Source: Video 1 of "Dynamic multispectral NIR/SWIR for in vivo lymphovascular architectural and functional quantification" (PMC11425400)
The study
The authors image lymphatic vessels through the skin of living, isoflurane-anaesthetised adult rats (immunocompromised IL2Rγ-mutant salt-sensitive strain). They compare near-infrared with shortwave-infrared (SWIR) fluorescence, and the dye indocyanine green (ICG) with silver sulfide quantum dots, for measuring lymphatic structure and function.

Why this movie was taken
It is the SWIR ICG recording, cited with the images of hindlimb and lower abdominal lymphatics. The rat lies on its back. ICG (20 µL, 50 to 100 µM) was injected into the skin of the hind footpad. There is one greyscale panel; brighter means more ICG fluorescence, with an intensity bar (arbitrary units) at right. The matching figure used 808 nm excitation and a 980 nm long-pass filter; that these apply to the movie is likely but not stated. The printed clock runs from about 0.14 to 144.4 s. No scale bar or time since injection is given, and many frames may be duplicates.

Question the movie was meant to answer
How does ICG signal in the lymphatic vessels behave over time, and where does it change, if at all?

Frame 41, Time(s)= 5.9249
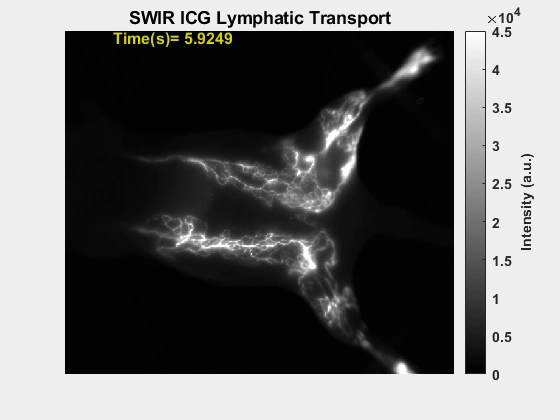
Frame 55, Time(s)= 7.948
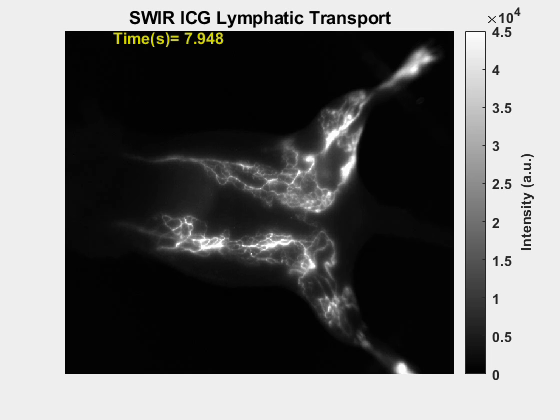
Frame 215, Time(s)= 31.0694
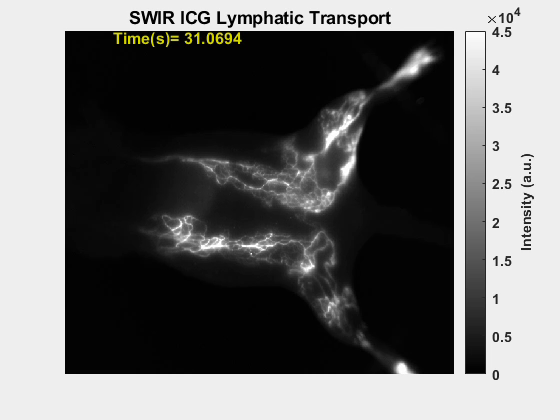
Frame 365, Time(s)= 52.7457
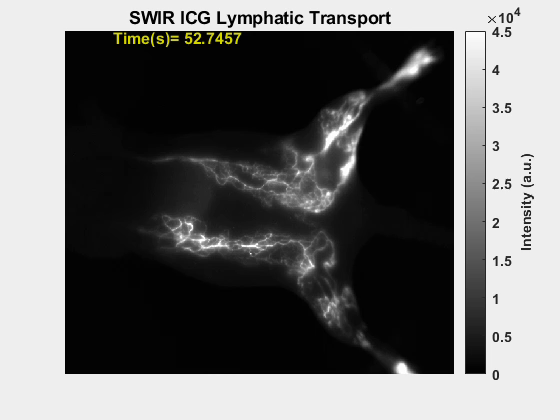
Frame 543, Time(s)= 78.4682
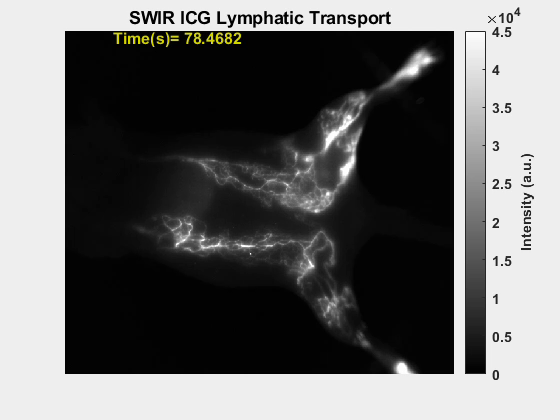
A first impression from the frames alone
A dimming wave runs backward from the launch point while lymph leaves forward. Seen (notes): as a packet sets off headward from the fork, signal falls by up to a third back along the thigh branch over about 2 s, then refills. Known: lymphatic muscle contraction can conduct against flow, and valves keep net transport forward. Inference: the fork may be the site where contraction starts, with waves spreading both ways. Suction, with the forward-emptying vessel drawing lymph out, would dim the feeder in a similar order, so intensity alone is not decisive. Seeing such a wave through intact skin would be unusual evidence for bidirectional conduction in vivo.

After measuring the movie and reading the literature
Dimming runs backward as lymph leaves a fork
Through the skin of one rat, in 12 of 13 tracked lymph launches from one fork, a band of dimming travelled backward along the feeding vessel while lymph left forward; a muscle contraction spreading both ways is the likely cause, but it was not tested.

In the upper limb of the frame, a hook-shaped thigh vessel feeds a mesh that empties into a headward trunk. In 12 of 13 launches that I tracked there, a dim band ran back along the hook as a bright packet left forward; one launch failed. Both launches in the first reader's window show it.

The tracker followed an assumed line, so the blind test matters. It found the ordered dip at 7 of 15 launches and at 0 of 286 launch-free start times. That is specific but misses half. On a second feeder guided tracking worked at 6 of 7 times, blind tracking at only 3 of 17. In the other limb 4 of 6 tested bands were clean, one unclear and one reversed.

The averaged hook wave takes about 1.4 s to cross 20 px, removes 16-23% of signal and then partly recovers, while static tissue stays within 0.7%. It moves at about the speed of forward packets. Motion, breathing and illumination do not explain it.

The cause is untested. No muscle signal, pressure or gap-junction block was available, and the diameter test showed no narrowing, although skin scatter inflates width fivefold. Conducted contraction is still the better reading: the front is ordered, and little bright lymph is pushed ahead of it beyond the first 8 px, as expected if valves send lymph headward. Evidence on decay is mixed. The hook average keeps its depth, but 3 of 4 clean lower-limb bands lost nearly half of theirs, which suits suction.

Packets in the lower limb add a hint. Of 11 hand-paired launches, 7 traces ended short of the fork, 3 reached it and 1 mis-tracked; stopping place rose with lag (rho 0.81), a relation that is partly geometric. Only 2 of the 7 stops have both a clean wave and a usable trace. Mutual extinction of two contractions would explain them, but this remains a suggestion.

The source paper measures forward bolus speed and mentions no backward wave in the text searched or in Figs 2-4; the supplement has only spectra. Backward conduction itself is known: mouse popliteal contractions in vivo start downstream in about 93% of cases, and rat mesenteric waves ex vivo are biased backward. What is left as new is seeing it through skin, from a visible fork into two feeders, in one rat. Higher-magnification diameter imaging at such a fork, with gap junctions blocked, would separate conduction from suction.

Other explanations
1. Suction, passive drainage or passive collapse with valves opening in sequence: 0.2. It fits the ordered dimming and the depth decay on 3 of 4 lower-limb bands. Against it: no decay in the hook average, and packets that stop rather than being drawn in, a point that rests on few clean events. No pressure or diameter data exclude it. 2. Dye-poor lymph flowing backward past valves: 0.03. It would need dye-rich lymph to follow from the trunk side, while the trunk packet moves away. Not separately tested. 3. Motion, breathing, laser or display change: 0.01. These would be simultaneous; the triggered control changed by under 1%. 4. Crossing-path artefact of the traced line in a tangled mesh: 0.01 for the hook, because difference images show the dim patch itself moving; it is higher for the second branch, where unguided tracking was ordered in only 3 of 17.

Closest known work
Nearest: PMC7600536 (opened): mouse popliteal collectors in vivo with fluorescent tracer; contractions start downstream in 92.6% of cases; ex vivo waves 7-8 mm/s. Same: backward-conducted contraction in vivo at a similar speed. Differs: diameter was measured, so contraction was shown; in vivo initiation sites were mostly out of view. PMC12148206 (opened at matching passages): rat mesenteric vessels ex vivo, retrograde bias, rare mid-segment origins; it cites Zawieja 1993 (50:50 in vivo), Crowe 1997 and McHale & Meharg 1992, which I did not open. PMC9982568 (opened at matching passages): SWIR imaging of rat lymphatic pump segments through skin; no retrograde conduction in passages read. PMC4785392 and PMC13568506: word search only; no match for retrograde in either text. PMC3744037 and PMC4742072: search results only. Left as new: backward dimming seen through skin from a visible fork, into two feeders of one limb, in one rat; and a suggestion of packets halting where waves meet.

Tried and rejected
Lower-limb thigh branch as the site in frames 298-365: dimming there follows packets forward. Width narrowing: none measured; the loop profile if anything widened (bootstrap 95% of the change 0 to 3 px). Loose trough detector with random starts: chance rate 36%, not relied on. Lower-limb bands at 74.8 s (unclear, rho 0.36) and 120.4 s (reversed, rho -0.96): counted as failures, perhaps because of the arriving packet. Packet speed-up near the fork, a direct suction test: frame spacing too coarse to decide. Lower-limb launches before 54 s were not entered in the halting test because packets overlap and the baseline is bright there.

